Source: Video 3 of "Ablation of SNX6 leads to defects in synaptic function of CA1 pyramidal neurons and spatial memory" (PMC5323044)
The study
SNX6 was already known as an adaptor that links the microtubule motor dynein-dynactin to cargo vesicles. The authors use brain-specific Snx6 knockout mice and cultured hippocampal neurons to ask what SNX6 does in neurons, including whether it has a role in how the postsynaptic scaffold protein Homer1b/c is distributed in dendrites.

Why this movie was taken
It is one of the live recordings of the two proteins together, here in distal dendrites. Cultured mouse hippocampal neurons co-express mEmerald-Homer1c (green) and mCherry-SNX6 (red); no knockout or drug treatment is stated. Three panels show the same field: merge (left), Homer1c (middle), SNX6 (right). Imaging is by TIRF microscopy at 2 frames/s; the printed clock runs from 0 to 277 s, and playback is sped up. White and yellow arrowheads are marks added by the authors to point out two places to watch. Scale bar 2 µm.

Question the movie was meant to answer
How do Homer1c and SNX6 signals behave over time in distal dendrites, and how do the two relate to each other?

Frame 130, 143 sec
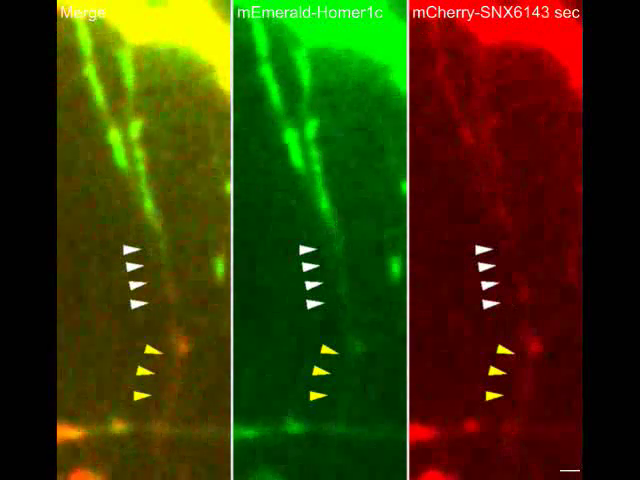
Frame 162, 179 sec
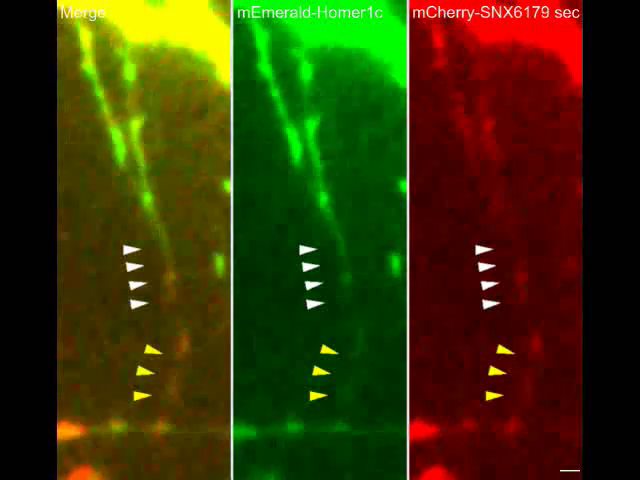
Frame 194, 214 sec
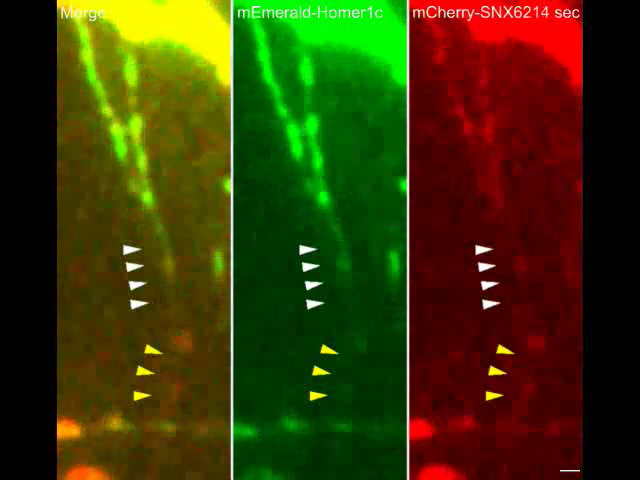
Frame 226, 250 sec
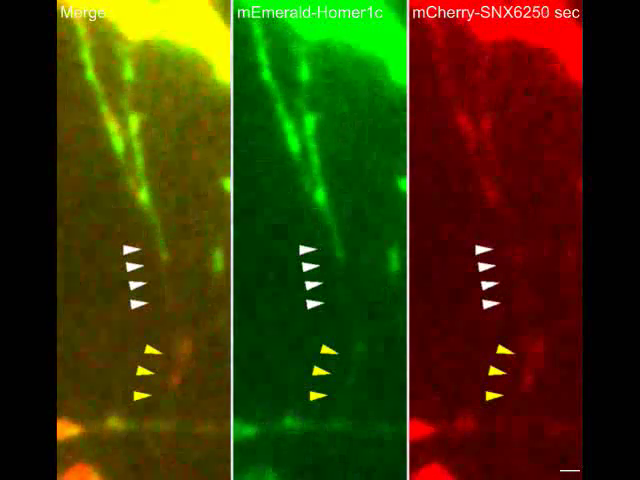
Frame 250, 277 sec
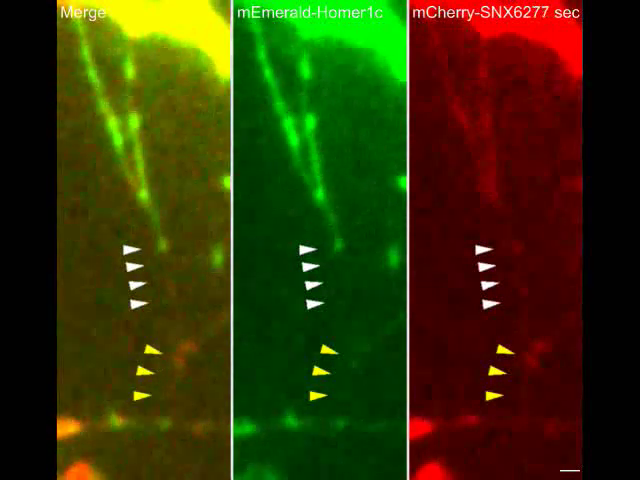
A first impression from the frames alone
Homer1c forms a spot on an SNX6 structure already in motion, and the pair shifts slowly toward the soma. Seen: SNX6 is present and creeping before any distinct Homer1c spot. A spot emerges at the same place from about 160 s and both move about 3 µm after 179 s, at roughly 0.03 µm/s. The nearby proximal Homer1c bead moves much less. Inference: Homer1c may be captured by an existing SNX6 membrane during transport, or swept up by the shortening thread. The order is clear, but recruitment is not proven, because total Homer1c between bead and spot does not clearly rise.

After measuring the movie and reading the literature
Homer1c brightens on a moving SNX6 spot
In one thin process of one neuron, a synaptic protein brightened about 3.5-fold on an already moving spot of the transport adaptor SNX6 while its uncorrected total over the shortening stretch stayed flat, so gathering of protein already there may explain it, but new recruitment is not excluded.

This is one event in one cell. The test that would decide its cause, an inert fill marker with photoactivated Homer1c, is not in the files.

A dim Homer1c thread runs from a bright bead near the soma toward a small SNX6 spot. The first reader's order is right. SNX6 is present and creeping from the first frame, about 0.01 µm/s relative to the bead. Homer1c there stays low until about 160 s, roughly doubles within ten frames and ends about 3.5-fold higher, while SNX6 there falls. From 177 s the pair moves 2.8 µm somaward at 0.035 µm/s; the bead hardly moves. Drift explains some early creep only.

Is Homer1c recruited, or gathered up? Uncorrected Homer1c between bead and spot is flat (21.7k, 23.3k, 21.8k) while the stretch halves. I first thought the whole thread was compressed. A check at fixed distances from the bead went against that: the proximal profile stays the same and the gain sits at the spot. The best reading is that Homer1c from the shortened part collects at the end. Late in the movie both channels fade beyond the spot, as in withdrawal.

This is not settled. SNX6 extends beyond the Homer1c edge until about frame 200; the onset is quick; SNX6 is not conserved. Bleaching references disagree: one branch loses 39%, the yellow-marked process about half, the bottom neurite about 20%, and the right blob nothing. A true gain could therefore be hidden, and capture by SNX6 remains open. A pure focus or compression artefact is unlikely: channels go opposite ways, neighbouring structures show no matching jump, and the authors' printed kymograph shows the same strengthening.

It did not repeat. In Video 4 SNX6 and Homer1b run together at roughly 1 µm/s; Video 2 was unreadable; the second moving SNX6 spot in this movie shows no clear Homer1c rise. One supplementary kymograph looks related but was not measured.

The paper prints the event as co-movement (Fig 6B), with a mean speed of 0.416 µm/s, over ten times faster than here. I found no mention of order, signal growth or shortening; Fig 6 supplement 1 and Fig 8 do not address it. The nearest other paper opened describes distal MAP2 drift at similar speed.

The observation is sound; its cause is open. Its value is a caution that this example of co-transport may partly reflect a shortening process.

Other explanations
A) Capture or recruitment of Homer1c onto the SNX6 structure, from the stretch it crosses or from elsewhere (0.3). For: quick onset; peak on SNX6, offset 0-2 px late; gain confined to the spot; direct SNX6-Homer1b/c binding (paper); a bleaching-hidden net gain is possible. Around onset the thread total proximal to the spot falls slightly on average, too noisy to decide. Against: uncorrected total does not rise; SNX6 at the spot falls.
B) Ordinary slow co-transport of a structure holding both from the start, Homer1c too dim early (0.15). For: Fig 6B shows a faint Homer1c line along the SNX6 track before the arrowhead. Against: 3.5-fold rise in one channel only.
C) Focus/TIRF height, flicker, codec or display as whole cause (0.1). Against: the channels move oppositely; the bottom neurite and branch show no matching jump at onset; the printed kymograph shows the same strengthening. A local approach of the process to the glass with SNX6 bleaching is not excluded.
D) Field drift: explains part of the early creep, not the 2.8 µm late shift.

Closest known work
Nearest, opened: PMC5323044 (source) plots the same event as co-movement. Left as new: only the measured timing, local gain and flat uncorrected total in that one event.
PMC13571933 (opened in passages): dynein-dependent net drift of MAP2 in dendrites at about 0.03 µm/s; similar speed, but distal direction, another protein, no moving spot.
PMC2714578 (search entry only): SNX5/SNX6 link to p150glued/dynein; no Homer.
PMC6890474 (search entry only): RNA granules hitchhike on lysosomes; like rival A in idea.
PMC4210090 (search entry only): PICK1 localises Ago2 to dendritic endosomes; no loading in motion in the opening returned.
Searches on retracting neurites gave no direct match among titles and openings.

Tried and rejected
Uniform compression of the thread: my first draft used rising density outside the spot as support; fixed-distance sampling shows no consistent rise, so it is withdrawn. The log-log slope of -0.99 only restates a flat total. A sharp early Homer1c edge is not claimed. SNX6 is not an inert comparator because it falls. Bleaching references disagree (-50% to no loss), so no correction was applied. Video 4's pixel tracker is broken by arrowheads, so speeds are approximate. Video 2 was not measurable.

